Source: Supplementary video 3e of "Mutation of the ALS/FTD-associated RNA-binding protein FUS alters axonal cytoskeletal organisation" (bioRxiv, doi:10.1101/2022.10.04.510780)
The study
The authors express GFP-tagged forms of the RNA-binding protein FUS in Xenopus laevis embryos and compare wild-type FUS, the ALS-associated mutant FUS(P525L) and FUS(16R), an artificial mimic of the hypomethylated FUS found in FTD, carrying sixteen added arginines. They study the axons of retinal ganglion cells in culture and in the brain.

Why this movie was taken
It accompanies the work in living embryos at about stage 45, and shows the FUS protein itself in cells. mRNA encoding FUS(16R)-GFP was injected into both dorsal blastomeres at the four-cell stage. The cells filmed are near the top of the spine, where expression is sparser than in the brain, so single cells can be told apart. The only signal is GFP fluorescence, shown in grey: brighter means more FUS(16R)-GFP or background light. Single panel, single focal plane, 60 frames, 1 s apart, about 1 min in all; no clock is printed. Scale bar 20 µm.

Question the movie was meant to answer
How is FUS(16R)-GFP distributed inside cells of the living embryo, and does that distribution change over about a minute?

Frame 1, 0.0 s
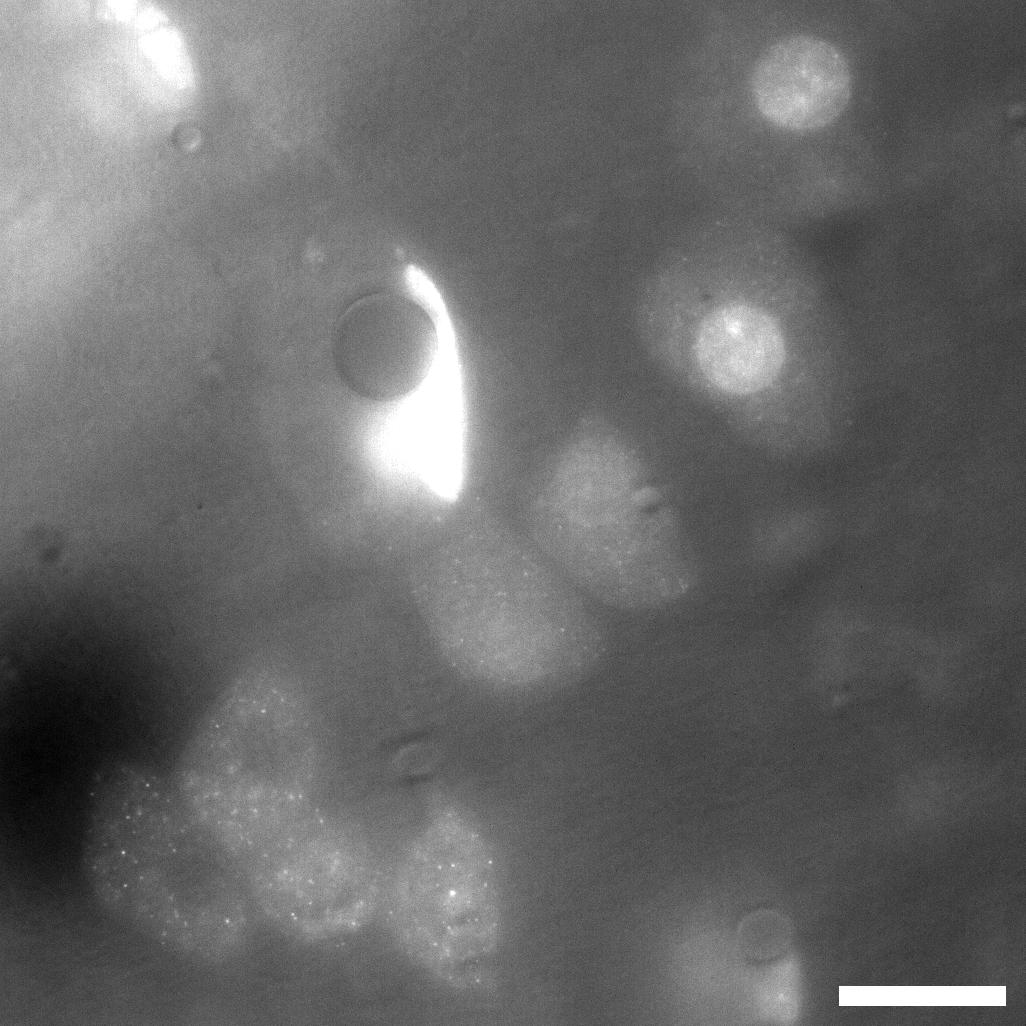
FUS shuttles between nucleus and cytoplasm: in other systems, transportin-1 binds its C-terminal localisation signal and keeps most of it in the nucleus, where it acts in transcription and splicing, while a smaller cytoplasmic pool joins RNA granules. Its tyrosine-rich low-complexity domain makes weak contacts with arginines elsewhere in the protein, which lets FUS condense. Arginine methylation weakens those contacts, so the sixteen extra arginines of FUS(16R) should favour condensation. The movie asks whether such assemblies exist in living embryonic cells and whether they change within a minute.

At this moment the cells hold FUS(16R)-GFP in different ways. Two cells concentrate it in round nuclei about 11 µm across, unevenly, with brighter patches inside; around the lower nucleus, a dimmer cytoplasm carries faint specks. The clustered cells farther away lack such a bright nucleus and instead show diffuse protein with many discrete submicrometre puncta, probably cytoplasmic condensates or RNA granules. Two cells between these groups are mostly diffuse, with few, weak puncta. The difference may reflect cell type, dose, or which part of each cell lies in focus. The saturated crescent pressed against a round, dark inclusion could be a very strong expresser or autofluorescent material. One frame cannot show whether the puncta are liquid, solid, mobile or stable.

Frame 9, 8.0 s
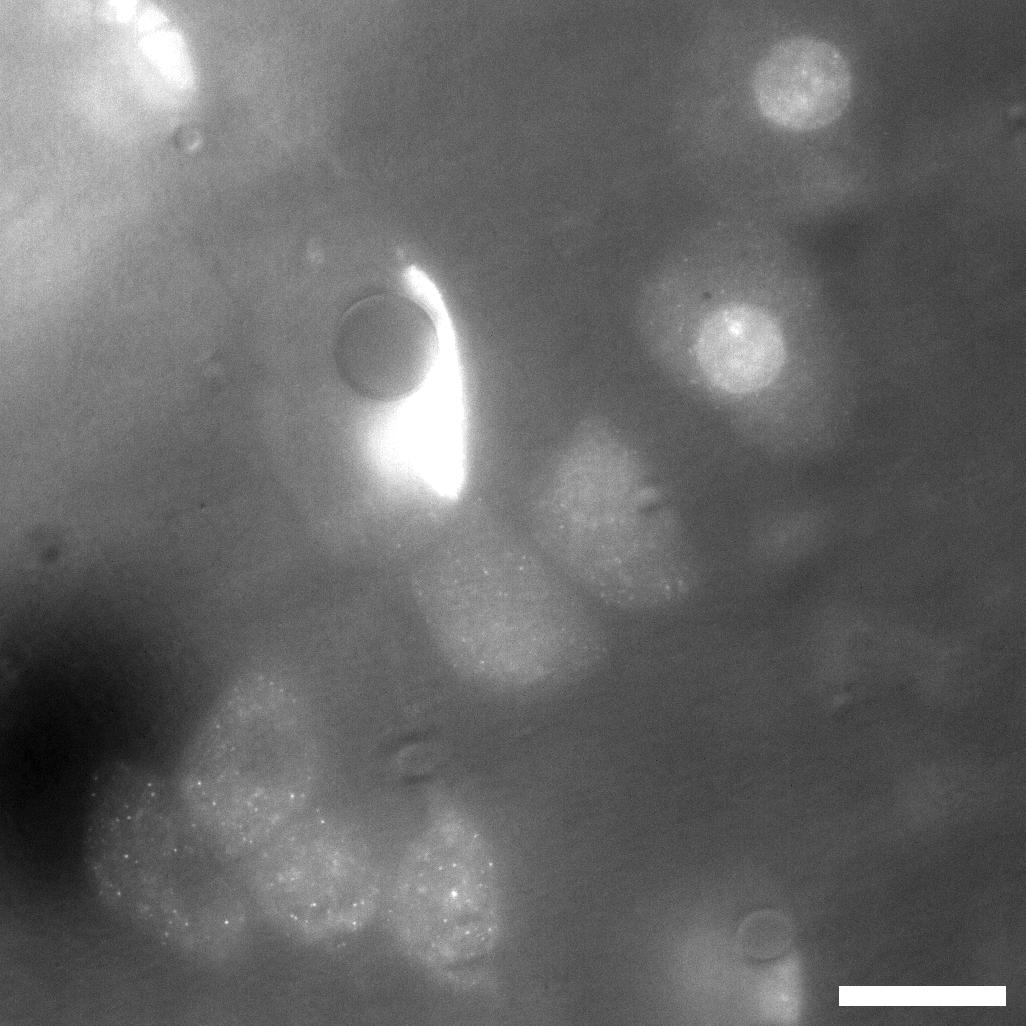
FUS(16R)-GFP keeps its overall partition over these eight seconds, while the small cytoplasmic assemblies shift within it. The two bright nuclei hold their size and contrast with the cytoplasm, and the bright patch in the lower one stays in place. Any nuclear import and export therefore causes no visible net shift, though a steady level says nothing about how fast individual molecules exchange.

In the clustered cells, the brightest punctum barely moves, and several other prominent ones can be matched close to where they began. Many fainter specks cannot be matched one to one. They are probably diffusing through a crowded cytoplasm and slipping in and out of the focal plane, with larger particles moving less or being tethered. No punctum clearly fuses, divides or dissolves. Persistence for eight seconds fits either a liquid condensate or a more solid RNA granule.

At least two clustered cells have a dimmer rounded centre ringed by puncta, possibly a nucleus with relatively little FUS(16R), though yolk or a vacuole could also exclude it.

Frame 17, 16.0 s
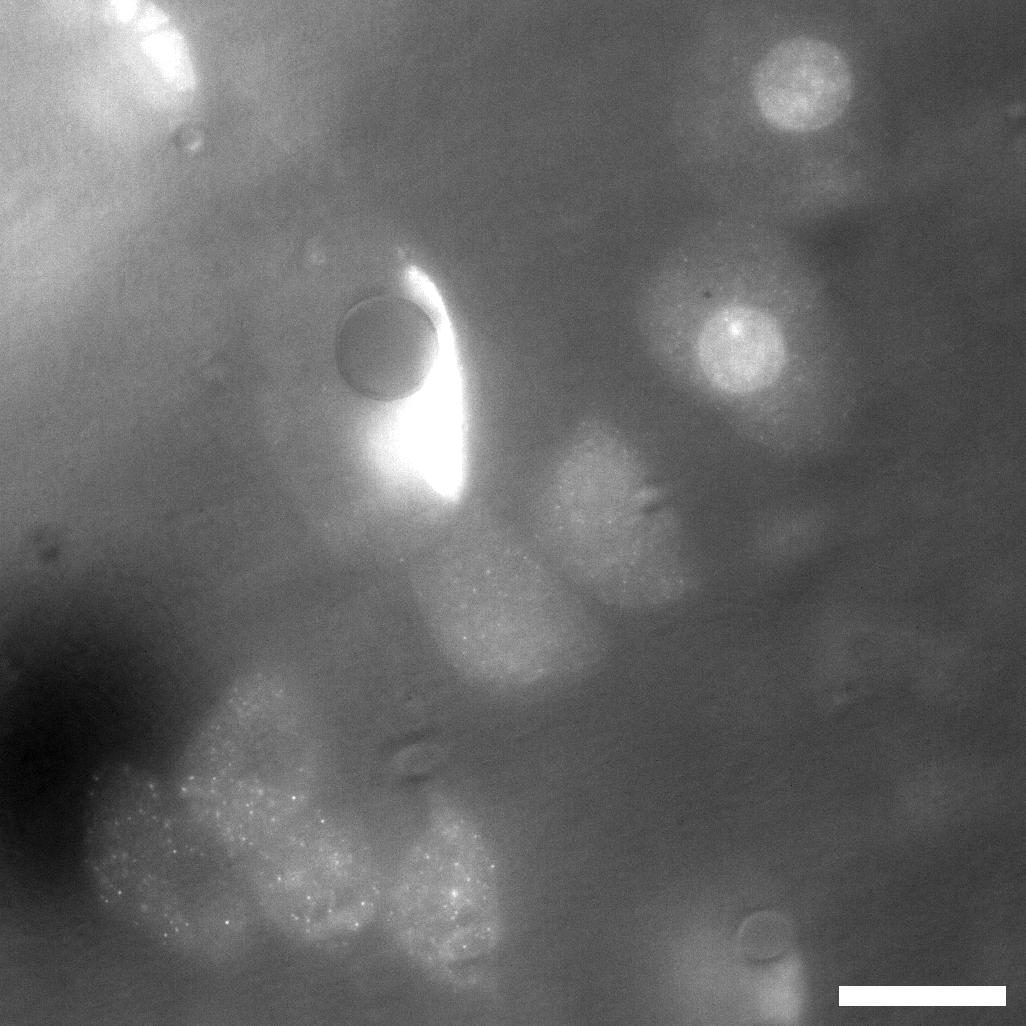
The clustered cells now separate FUS(16R)-GFP assemblies into two kinds by mobility. Several discrete puncta, including one at the lower edge of the leftmost cell and one where the upper and middle cells meet, have stayed within roughly 0.3 µm for eight seconds. A freely diffusing particle of a few hundred nanometres would probably wander micrometres in that time, even in cytoplasm ten times more viscous than water. These puncta are therefore probably held by the cytoskeleton, membranes or a dense RNA-protein meshwork. Being held in place does not make them solid inside. Other puncta, most obviously in the upper cell, change place from one second to the next.

The two more diffuse cells hold the same mixture at lower brightness. In each, some faint puncta have kept their sites since the start, while others come and go within a second or two, as expected for small assemblies crossing the focal plane, though noise contributes at this brightness. The brightest punctum in the cluster looks dimmer without leaving its site, probably through a slight axial shift rather than dissolution.

The bright nuclei and the patch in the lower one are unchanged, so no net redistribution is detectable, and no fusion or fission is clear.

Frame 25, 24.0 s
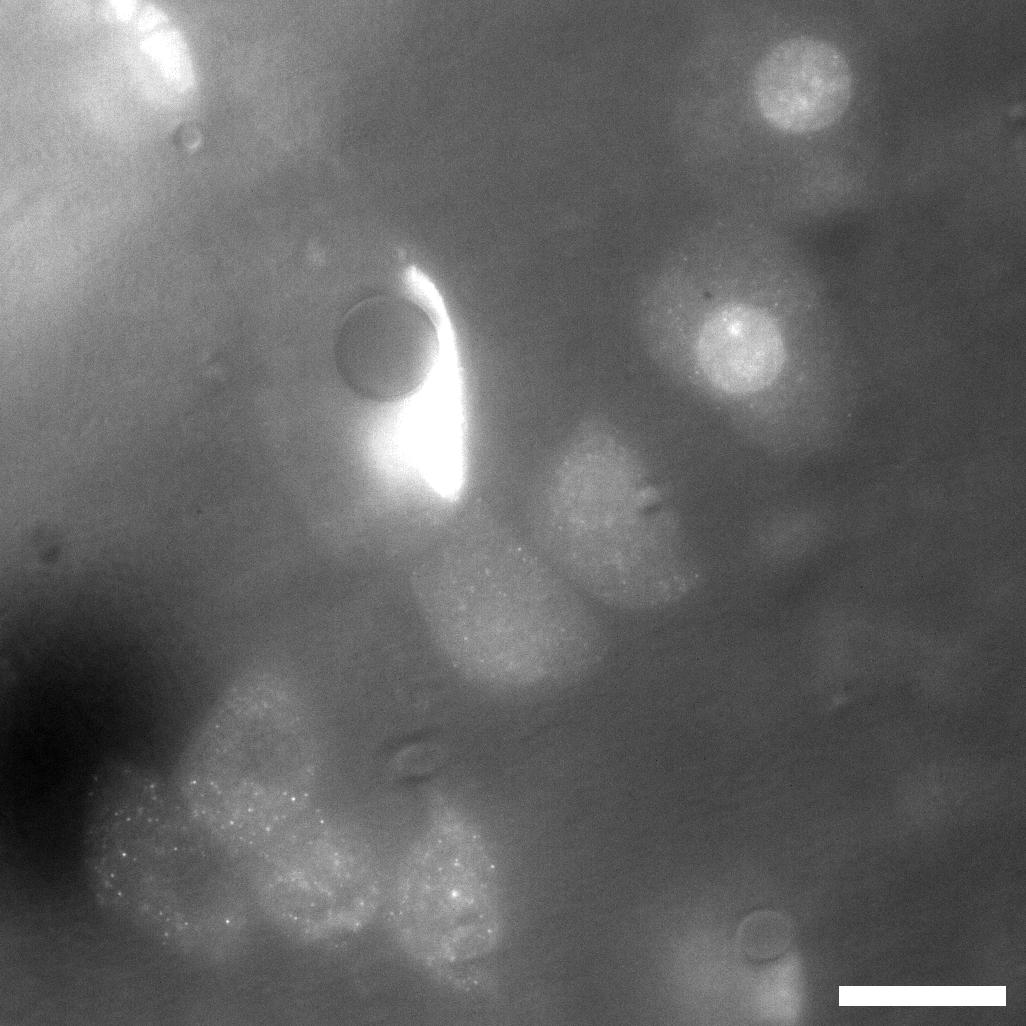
FUS(16R)-GFP assemblies keep turning over in the focal plane while a subset stays fixed. The punctum where the upper and middle cells meet, the one at the lower edge of the leftmost cell and the brightest one in the rightmost cell are all still at their sites, now for at least another eight seconds, which strengthens the case for tethering. The brightest one has also regained most of the brightness it had lost, as a granule moving slightly in depth would.

In the middle clustered cell, puncta near the lower edge weaken one by one rather than together: one fades by about 18 s, and two others dip by roughly a third for a second or two around 24 s, while another at the same edge keeps its brightness. Staggered changes of this kind suit separate granules moving in depth better than coordinated dissolution, but a single plane cannot exclude loss of the one that faded.

The upper clustered cell still shows its dim, rounded, puncta-poor centre, supporting a nucleus there with relatively little FUS(16R). The more diffuse cell nearest the bright nuclei has a faintly brighter round region about 10 µm across, possibly a nucleus with only slight enrichment. If so, nuclear partitioning varies between cells, but within each cell it has not visibly shifted, and no fusion or fission is clear.

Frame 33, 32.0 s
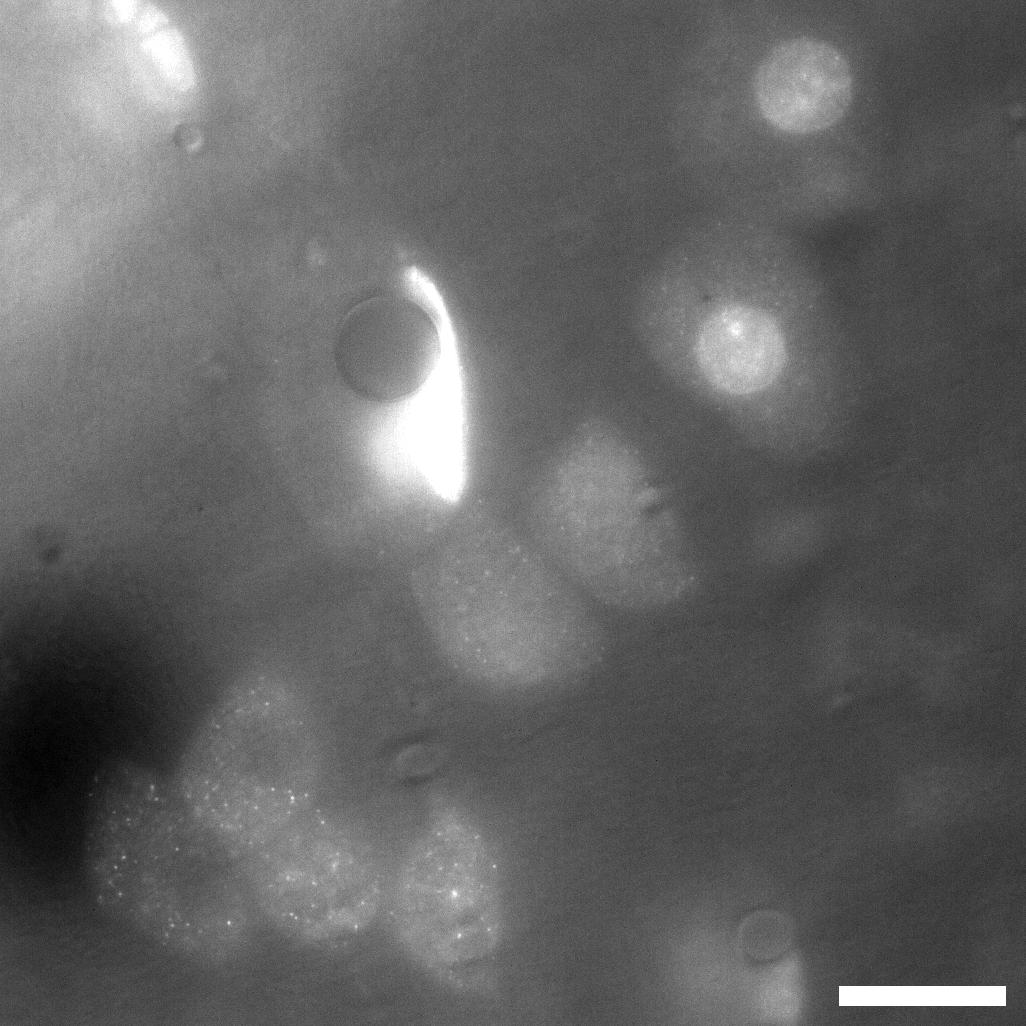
FUS(16R)-GFP still exchanges its small assemblies through the focal plane without changing how the protein is divided within each cell. In the middle clustered cell, the two lower-edge puncta that dipped around 24 s are bright again at the same sites, which argues against dissolution and favours small movements in depth. In the rightmost clustered cell, another punctum now stands out below the brightest one, and it brightens and fades from one second to the next, again as a granule crossing focus would. In the upper cell, the bright, mobile puncta at the edge beside the leftmost cell disappear at about 28 s, having probably moved out of the plane.

The brightest punctum and those anchored earlier remain in place. The more diffuse cells keep faint puncta at fixed sites too, and one has a few specks at its tapered end. The faintly brighter round region in the diffuse cell nearest the bright nuclei keeps its contrast with the surrounding cytoplasm, so a slightly enriched nucleus there remains plausible.

The bright nuclei and the patch in the lower one hold steady. No fusion or fission can be followed.

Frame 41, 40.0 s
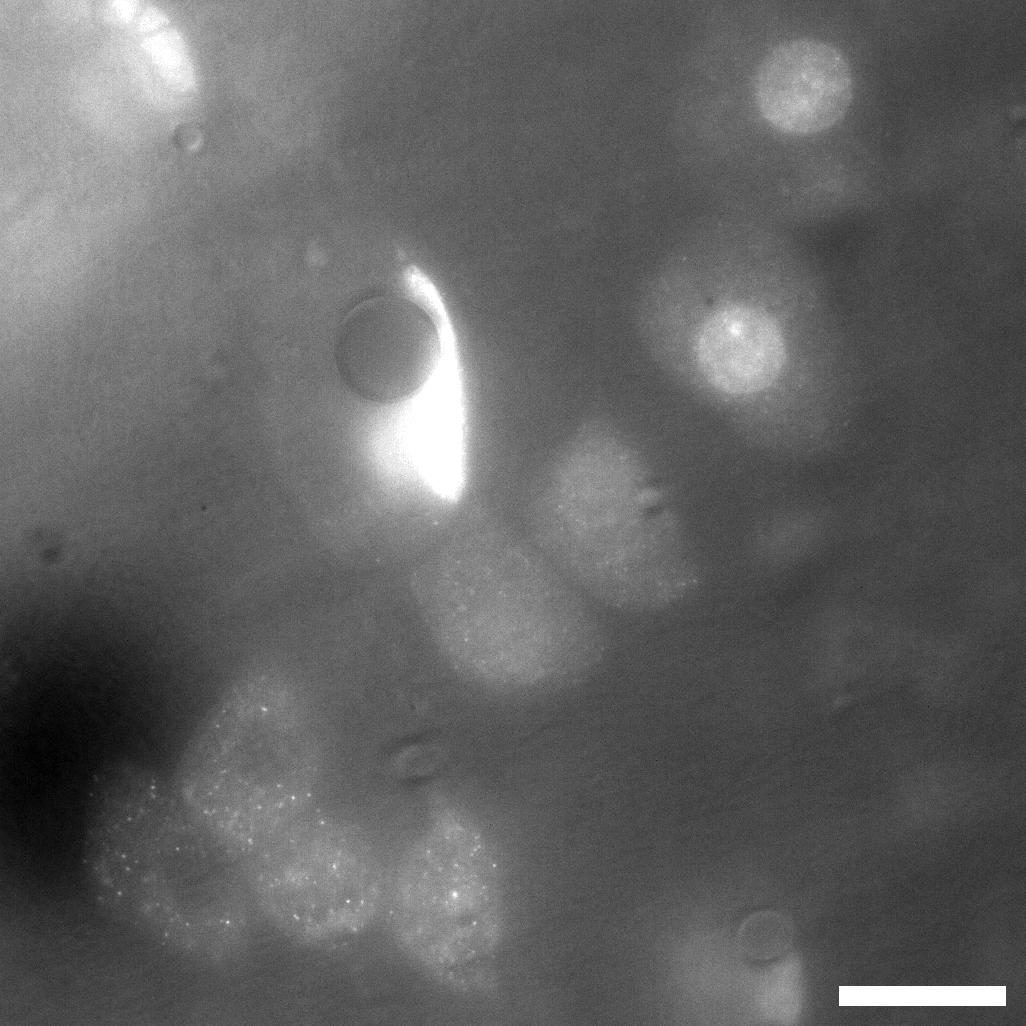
FUS(16R)-GFP assemblies remain a mixed population, some held and some moving, with no sign of the cells building or clearing them. The brightest punctum in the rightmost clustered cell, the one where the upper and middle cells meet and the one at the lower edge of the leftmost cell are still near their sites, so some assemblies have now lasted at least half a minute. The punctum below the brightest one has weakened again, so its prominence at 32 s was probably a passage through focus rather than growth.

At the lower edge of the upper clustered cell, a tight group loses brightness while one punctum holds its place and a neighbour ends about 0.3 µm farther from it. The gap between the two swings between roughly 1.3 and 1.95 µm from second to second, so this is jitter of two separate granules rather than fission. A brighter punctum near this cell's top probably came into focus.

Puncta still avoid its dim centre, supporting a nucleus there. The diffuse cell keeps specks at its tapered end, and the bright nuclei show no net change.

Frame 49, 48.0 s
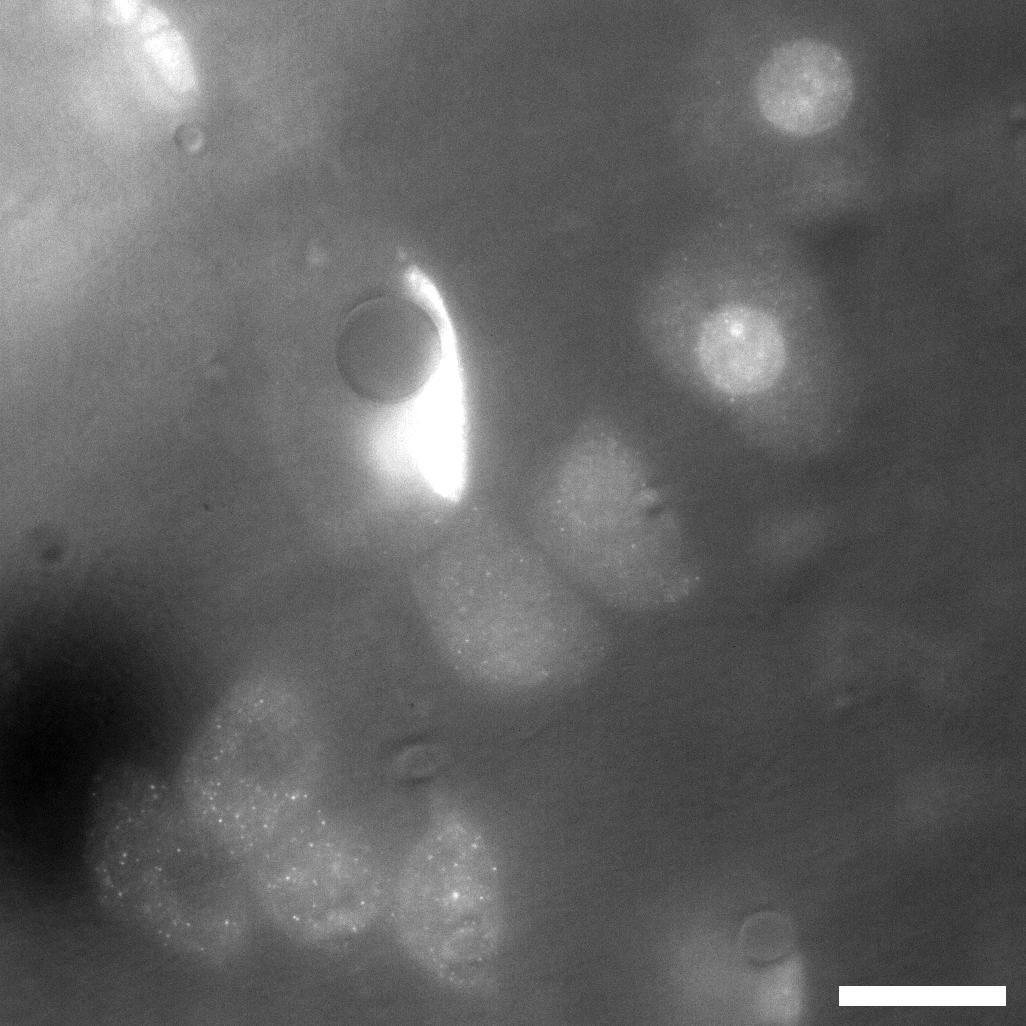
FUS(16R)-GFP assemblies still move locally while each cell keeps its overall distribution. In the upper clustered cell, the paired puncta continue to jitter, their gap swinging between about 1.2 and 1.95 µm and standing at 1.5 µm now, without merging. That back-and-forth supports confined motion of two separate granules and argues against fission. The brightest punctum and the long-lived ones in the cluster stay near their sites, so some assemblies have lasted the whole 48 s so far.

In the rightmost clustered cell, the curved, loop-like contour below the brightest punctum has been there since the start and keeps its contrast. A similar outline lies in the tissue beside the cluster, outside any labelled cell, so the loop is probably the edge of a refractile body such as a yolk platelet or vesicle, in or over the cell, rather than a FUS condensate.

The diffuse cell nearest the bright nuclei keeps its slightly brighter round centre, with specks mainly around it. This favours a nucleus with mild enrichment and puncta in the cytoplasm. The strongly labelled nuclei show no net change.

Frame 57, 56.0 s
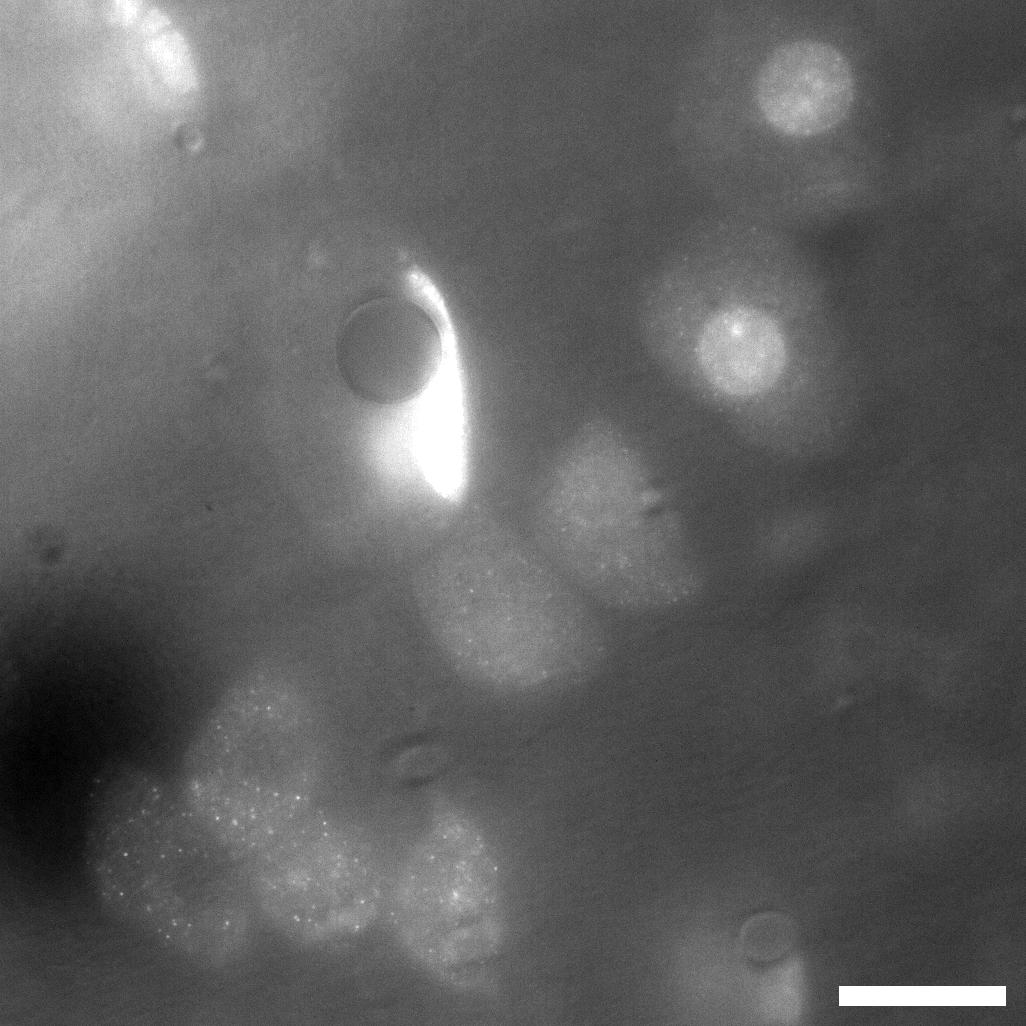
FUS(16R)-GFP ends nearly a minute of imaging divided much as it began: concentrated in two nuclei, and elsewhere mostly diffuse with small cytoplasmic assemblies. In the leftmost clustered cell, the lower-edge punctum and several others hold their sites, as does the one where the upper and middle cells meet, so some assemblies have persisted throughout, probably tethered.

In the upper clustered cell, the fainter of the paired granules drops to about a third of its brightness within one second, between 54 and 55 s, leaving a weak spot. Its partner shifts about 0.3 µm toward it but gains no brightness, as it should have done had the two merged. The fainter granule therefore more probably left focus. At this cell's edge beside the leftmost cell, a bright, broad assembly appears at about 54 s where nothing was in focus shortly before; bright mobile puncta occupied the same place earlier, so one or more have probably moved back into the plane.

The rightmost cell's brightest punctum stays in place but has dimmed, while the loop below it is unchanged. It dimmed and recovered at this site before, so axial motion again seems likelier than dissolution.

Net partitioning is therefore stable on this timescale while some granules move locally. Molecules could still exchange rapidly within stable puncta; photobleaching recovery would be needed to tell liquid from solid.

